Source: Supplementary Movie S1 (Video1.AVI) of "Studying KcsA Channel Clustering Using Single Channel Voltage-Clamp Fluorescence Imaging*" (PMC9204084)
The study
The authors put purified, dye-labelled KcsA potassium channels (E71A-H124C mutant, expressed in E. coli) into artificial planar lipid bilayers. They image single channels while recording ionic current, and test how the lipids affect channel behaviour.

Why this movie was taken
It follows individual fluorescent spots in a freestanding bilayer, where channels can diffuse sideways. There are no cells. Each channel has four subunits, each with one site for an AlexaFluor maleimide dye, so a white spot on the dark background is one or more labelled channels and its brightness reflects how many unbleached dyes it holds. Spots can also dim by photobleaching. Single panel, one small cropped field, EMCCD camera, pH 4 on both sides. Exposure was 200 ms in these recordings; the frame interval, scale, dye colour and exact lipid for this clip are not stated. The file has no descriptive caption; it is matched to the only movie cited in the text.

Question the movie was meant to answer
How do nearby labelled spots move relative to one another over time, and what happens to their number and brightness?

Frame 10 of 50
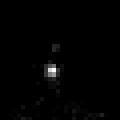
KcsA is a bacterial potassium channel built from four identical subunits around one central pore. In other work, acid on its intracellular side opens the inner gate, and the E71A mutation removes inactivation at the selectivity filter (PMC5711375), so at pH 4 these channels should be mostly active, although fluorescence alone cannot show gating. Each subunit carries a cysteine at position 124, near the intracellular end of the pore-lining helix, so one tetramer can hold up to four Alexa dyes. The freestanding bilayer acts as a two-dimensional fluid with no solid support beneath it, in which channels should diffuse by thermal motion. The movie tests whether neighbouring channels wander independently, meet and stay together, or separate, with brightness reporting the remaining dyes.

The membrane holds two labelled sources, which have been present since light first appears in frame 3. The bright one is a compact spot blurred to about the optical limit, far larger than the protein; it could be one well-labelled tetramer or several channels too close to resolve. The fainter one returns in every frame as a small compact peak, so it is a labelled source with fewer working dyes and not background, unlike the dim signal that flickers at random elsewhere. From frame 3 to frame 9 both shift one spot width or a little more, mainly in the same direction, which suggests shared membrane drift on top of diffusion. Their separation, a little over three spot widths at first, falls to about two and a half by frame 10, so they also move relative to each other.

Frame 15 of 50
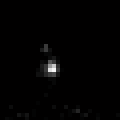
The weaker KcsA source moves steadily sideways through the lipid, by about one spot width in five frames, while the bright source stays within a quarter of a spot width of its starting place. Uniform drift of the whole membrane would have carried both together, so the weaker source is probably diffusing on its own or riding a local flow. The bright source seems less mobile just now, but it covered more than a spot width before frame 10, so it is not fixed. Size is a poor explanation for the pause: in freestanding bilayers diffusion falls only weakly as a membrane inclusion grows (PMC6023006). Chance or passing local restraint would do.

The weaker source gives roughly a fifth of the bright one's light, as expected if it carries fewer working dyes. Neither source shows a lasting step down. The bright peak dips in frame 12, but its light then spreads over a wider area and the total hardly changes, so no dye need have been lost.

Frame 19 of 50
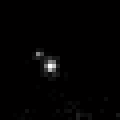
The weaker KcsA source keeps wandering through the fluid bilayer and now swings partly around its bright neighbour. It moves about one spot width, while the bright source shifts by less than a third of that. Their separation falls only from a little over two spot widths to just under two, so most of this motion changes their relative direction. The weaker source has not clearly turned back along its sideways path since frame 10, which makes the path straighter than a typical random walk. A local flow or attraction could do that, but so few steps cannot exclude chance, and this small approach is not evidence of binding. The faint signal bridging them is probably overlap of their blurred edges, because two distinct peaks remain.

The weaker source gives nearly twice its earlier average light in the last two frames. Less movement during the exposure would sharpen its peak but not add this much, so dyes returning from a dark state, changing excitation or focus, camera fluctuations or overlap with the bright source are more likely; bleaching can only remove light. The bright source shows no bleaching step. Its low mobility over these frames hints only weakly at local restraint.

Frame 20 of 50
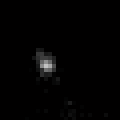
The two labelled KcsA sources are now close enough in the bilayer that their blurred images run together. The bright source makes one of its larger steps so far, about half a spot width toward its neighbour, while the weaker one hardly shifts but loses its sharp peak and becomes a faint shoulder on the bright source's near edge. Their separation falls from nearly two spot widths to about one and a half. Since they do not shift in the same direction, diffusion explains this better than drift of the whole membrane. The step also weakens my suggestion that the bright source is restrained, although overlapping light may exaggerate it.

Both peaks dim, yet the combined light is as high as in the previous frame and is only spread over a wider area. That points to movement during the exposure and overlap, not dye bleaching. Overlap of the images does not show contact: the channels are far smaller than the blur and could still be well apart. Whether they stay together or separate is the next test.

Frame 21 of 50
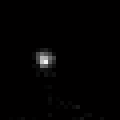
The two labelled KcsA sources have come closer in the bilayer than the optics can resolve, so they now appear as one compact spot. The weaker source's shoulder is gone as a separate feature, while the bright peak has moved another two thirds of a spot width toward where it lay. This second step toward the neighbour further weakens my idea that the bright source is restrained, although the weaker source's overlapping light exaggerates its apparent shift.

The merged spot gives as much light as the two sources gave together just before, clearly more than the bright one alone, and its image is about a quarter broader than the bright source's had been. Both signs say that the weaker source's dyes are still shining inside the spot, so it has joined the bright source's image and not simply bleached. Diffusion could bring them this close without attraction. Channels sharing one blurred spot may still be many protein widths apart, so binding would require them to keep moving together.

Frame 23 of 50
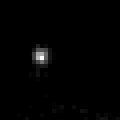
The labelled KcsA sources still share one unresolved spot, whose centre moves diagonally by about half a spot width in two frames. Since frame 19 the bright source's peak has covered about one and a half spot widths, and the merged spot now lies within about a third of a spot width of where the weaker source was last resolved. The bright source has therefore closed most of the gap, so it is not held in place; why it moves more now than before is unknown. With no second resolved source as a reference, drift of the whole membrane can no longer be separated from diffusion. Frame 22's bent bright core could reflect two sources not quite on top of each other, but movement during the exposure or camera noise could give the same shape.

The summed light falls by about a tenth in frame 23 but stays above what the bright source gave alone, so the weaker source probably still contributes. The faint signal beside the spot is no stronger than background flicker and does not show separation. Three merged frames suit either a chance encounter or association, so binding remains untested.

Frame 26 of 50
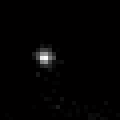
The labelled KcsA sources stay within one unresolved spot, which stops advancing after frame 23 and turns back. Over three frames it moves just under half a spot width sideways, undoing the sideways part of the shift made from frame 21 to frame 23. This reversal suits diffusion better than steady membrane drift. The core changes from a single brightest point to two equally bright neighbours, most simply because the centre now falls between camera elements. No second peak or lasting shoulder shows the weaker source leaving.

The merged state has now lasted six frames. The weaker source earlier covered a spot width or so in a similar number of frames, so its failure to reappear modestly favours association, although two independent channels could remain this close by chance. Total light dips in frames 24 and 25 and recovers fully in frame 26. It stays above what the bright source gave alone, and the image remains broader than that source was, so hidden bleaching of the weaker source does not explain why it no longer appears.

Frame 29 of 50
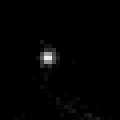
The merged KcsA spot keeps moving through the bilayer as a unit, advancing a little over a third of a spot width in three frames and in the same direction as over the previous three. Its brightest core changes shape as expected when a single blurred image crosses the camera grid in small steps. A run of this length in one direction can occur by chance in thermal diffusion, but slow membrane drift could also contribute.

No second peak breaks away. A faint point just outside the spot persists through frame 28 and then fades, but it is too weak and isolated to show a departing channel. The sources have now been unresolved for nine frames, modestly strengthening the case for association. Total light varies by roughly a tenth but stays near the level of the two sources together, so the weaker source's dyes are probably still present. Independent channels remaining within the blur by chance is the main alternative.

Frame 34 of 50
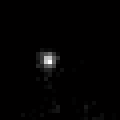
The merged KcsA spot slows and lingers in the bilayer, moving about a third of a spot width overall in five frames, about what it covered in the previous three. Most of that shift comes in the first step, after which its centre wavers sideways by a smaller amount and returns. Uneven, reversing steps are expected of thermal diffusion and argue against steady membrane drift, although they are close to the limit of what this coarse image can resolve.

The weaker source still does not emerge. The core bulges on one side in frame 30 and on the opposite side in frame 31, then becomes compact again, so the bulges are probably noise or motion blur and not a channel leaving. The sources have now been unresolved for fourteen frames, which adds modestly to the case for association. Total light is steady and as high as the two sources gave together before they merged, and the image stays broader than the bright source alone had been. Both argue that the weaker source's dyes have not bleached.

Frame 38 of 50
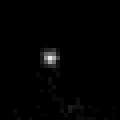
The merged KcsA spot keeps jittering slowly in the bilayer, with a net shift of about a third of a spot width in four frames. A small step comes first, then its centre barely moves until another sideways step in the last frame. Such pauses and changes of direction suit thermal diffusion, although noise can account for much of movement this small.

The weaker source has still not separated after eighteen unresolved frames. Faint signal recurs far from the spot, but its pattern rearranges every frame without forming a compact peak, so it is more likely uneven background than a departing channel. Up to frame 37 the spot's light stays above what the bright source gave alone, which favours both sources still being inside it over hidden bleaching of the weaker one. Association and chance proximity remain the main readings.

The spot's light dips, recovers in frame 37 and falls again in frame 38. The recovery rules out permanent bleaching for the first dip, while the latest fall must persist before it could count as dye loss.

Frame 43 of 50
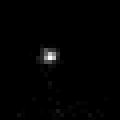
The merged KcsA spot wavers almost in place, so its protein is still diffusing slowly through the bilayer or sitting near the limit of measurable motion. Its centre shifts sideways by about a quarter of a spot width in frame 39 and by a similar amount at right angles in frame 40. It then lingers before moving back sideways in frame 43, for a net shift of only about a fifth of a spot width. This returning path again argues against steady membrane drift.

The fall in light seen in frame 38 now persists. The spot dims further in frames 40 and 41 and recovers by frames 42 and 43, but only to the level of frames 38 and 39, about a tenth below the average of the earlier merged frames. This suits loss of one or a few dyes, from either source. A slow change in focus or excitation is also possible, because the light of the two sources dipped and recovered reversibly before they merged.

No second source emerges after twenty-three unresolved frames. The spot remains brighter and broader than the bright source was alone, so part of the weaker source's light may still be there, but hidden bleaching is now harder to exclude.

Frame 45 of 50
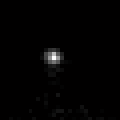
The merged KcsA spot starts moving through the bilayer again, its centre shifting sideways by about two fifths of a spot width in two frames, more than its net shift over the previous five. The move comes as two similar steps in one direction, continuing the last step of frame 43, and is more convincing than a one-frame flicker. A short run after a pause still suits thermal diffusion, although brief membrane drift could look the same with no second source for comparison. The protein is therefore slow but still mobile, not firmly held.

No resolved neighbour is left behind. A faint tail on one flank is visible in frames 44 and 45, but it rearranges and forms no compact peak, so it is weak evidence for a departing channel. Total light stays near the lower level reached in frame 38, consistent with a small lasting dye loss. Whether the weaker source still contributes, and moves jointly with the bright one, remains undecided after twenty-five unresolved frames.

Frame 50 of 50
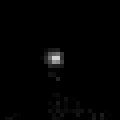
The merged KcsA spot slows again in the bilayer, its centre wandering by only about a quarter of a spot width overall in five frames. It steps sideways in frame 47, returns most of the way in frame 48 and steps out again in frame 49, while also creeping at right angles. The run of frames 44 and 45 therefore did not continue at that pace, and this halting path again suits slow thermal diffusion, with noise contributing to such small steps.

No second source emerges: isolated faint points beside the spot in frames 47 and 50 do not form a track. The peak looks slightly dimmer in the last two frames, but the total is little changed, so no further dye loss is indicated. The light has stayed about a tenth below its earlier merged level since frame 38.

Overall, two sources approached, became unresolvable and stayed so for thirty frames. The light of both was present in the merged spot up to about frame 37, so the weaker source did not simply bleach as they met; a small lasting dimming followed. Lasting association is plausible, but continued chance proximity, or later bleaching of the weaker source, remains possible.

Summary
KcsA is a tetrameric potassium channel whose four subunits can each carry one dye. In a freestanding bilayer, thermal motion moves labelled channels sideways through fluid lipid, and their brightness follows the unbleached dyes. The frame interval and scale are not stated, so times are frame numbers and distances are in widths of the blurred spot.

From frame 3 the membrane holds one bright source and one weak source, with about a fifth of its light, a little over three spot widths apart. Up to frame 9 both shift mainly in the same direction, which suggests some shared drift. From frames 10 to 19 the weaker source moves about two spot widths and swings partly around its neighbour, while the bright one moves much less. From frames 19 to 23 the bright source's peak moves about one and a half spot widths toward the weaker source; their images join at frame 20 and form one unresolved spot from frame 21. That spot turns back after frame 23 and moves about one and a half spot widths, mostly in one direction, by frame 50, with pauses and reversals. No second source reappears in thirty frames.

The merged spot at first holds the light of both sources, then stays about a tenth dimmer from frame 38. Diffusion explains the uneven paths, although slow membrane drift could contribute. Gating cannot be seen.

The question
The movie answers this partly. From frames 10 to 19 the two sources move relative to each other in ways that uniform membrane drift cannot explain. They then approach (frame 20), merge (frame 21) and stay unresolved through frame 50, so the visible number falls from two to one. This is not simply bleaching of the weaker source: up to frame 37 the merged spot is roughly as bright as the two together and broader than the bright source alone. From frame 38 the light falls by about a tenth and does not return to its earlier level. Loss of one or a few dyes fits, but slow changes in focus or excitation are not excluded, since light also dipped and recovered before the merger. Prolonged joint movement fits association, but the movie cannot prove binding, because the sources could stay within the blur by chance and the weaker one could have bleached later. Channel number per spot stays unknown.

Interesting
1. The weaker source moves more than the bright one from frames 10 to 19, and nearly straight. A larger bright cluster is a poor explanation, because diffusion in freestanding bilayers depends only weakly on inclusion size (PMC6023006), and the bright source moved more than a spot width before frame 10. Local flow, attraction or chance could do it. Confidence is low with such short tracks. Many tracks with fixed markers in the membrane would separate flow from diffusion.

2. The bright source takes its larger steps at the encounter (frames 20 to 23) and ends close to where the weaker source was last resolved. This could be chance, local flow, attraction, or a position pulled by overlapping light. Confidence is low. Two-colour labelling would track each partner separately.

3. The sources remain unresolved for thirty frames after meeting. In other work KcsA tetramers self-associate into clusters, which anionic lipids disperse, and clustered channels can gate together (PMC7177331). The same association may be at work here, but confidence is low to moderate, because the blur hides distances far larger than a channel. Two-colour co-tracking or FRET across lipid mixtures, compared with simulated random encounters, could test it; simultaneous current recordings could show whether close channels gate together.

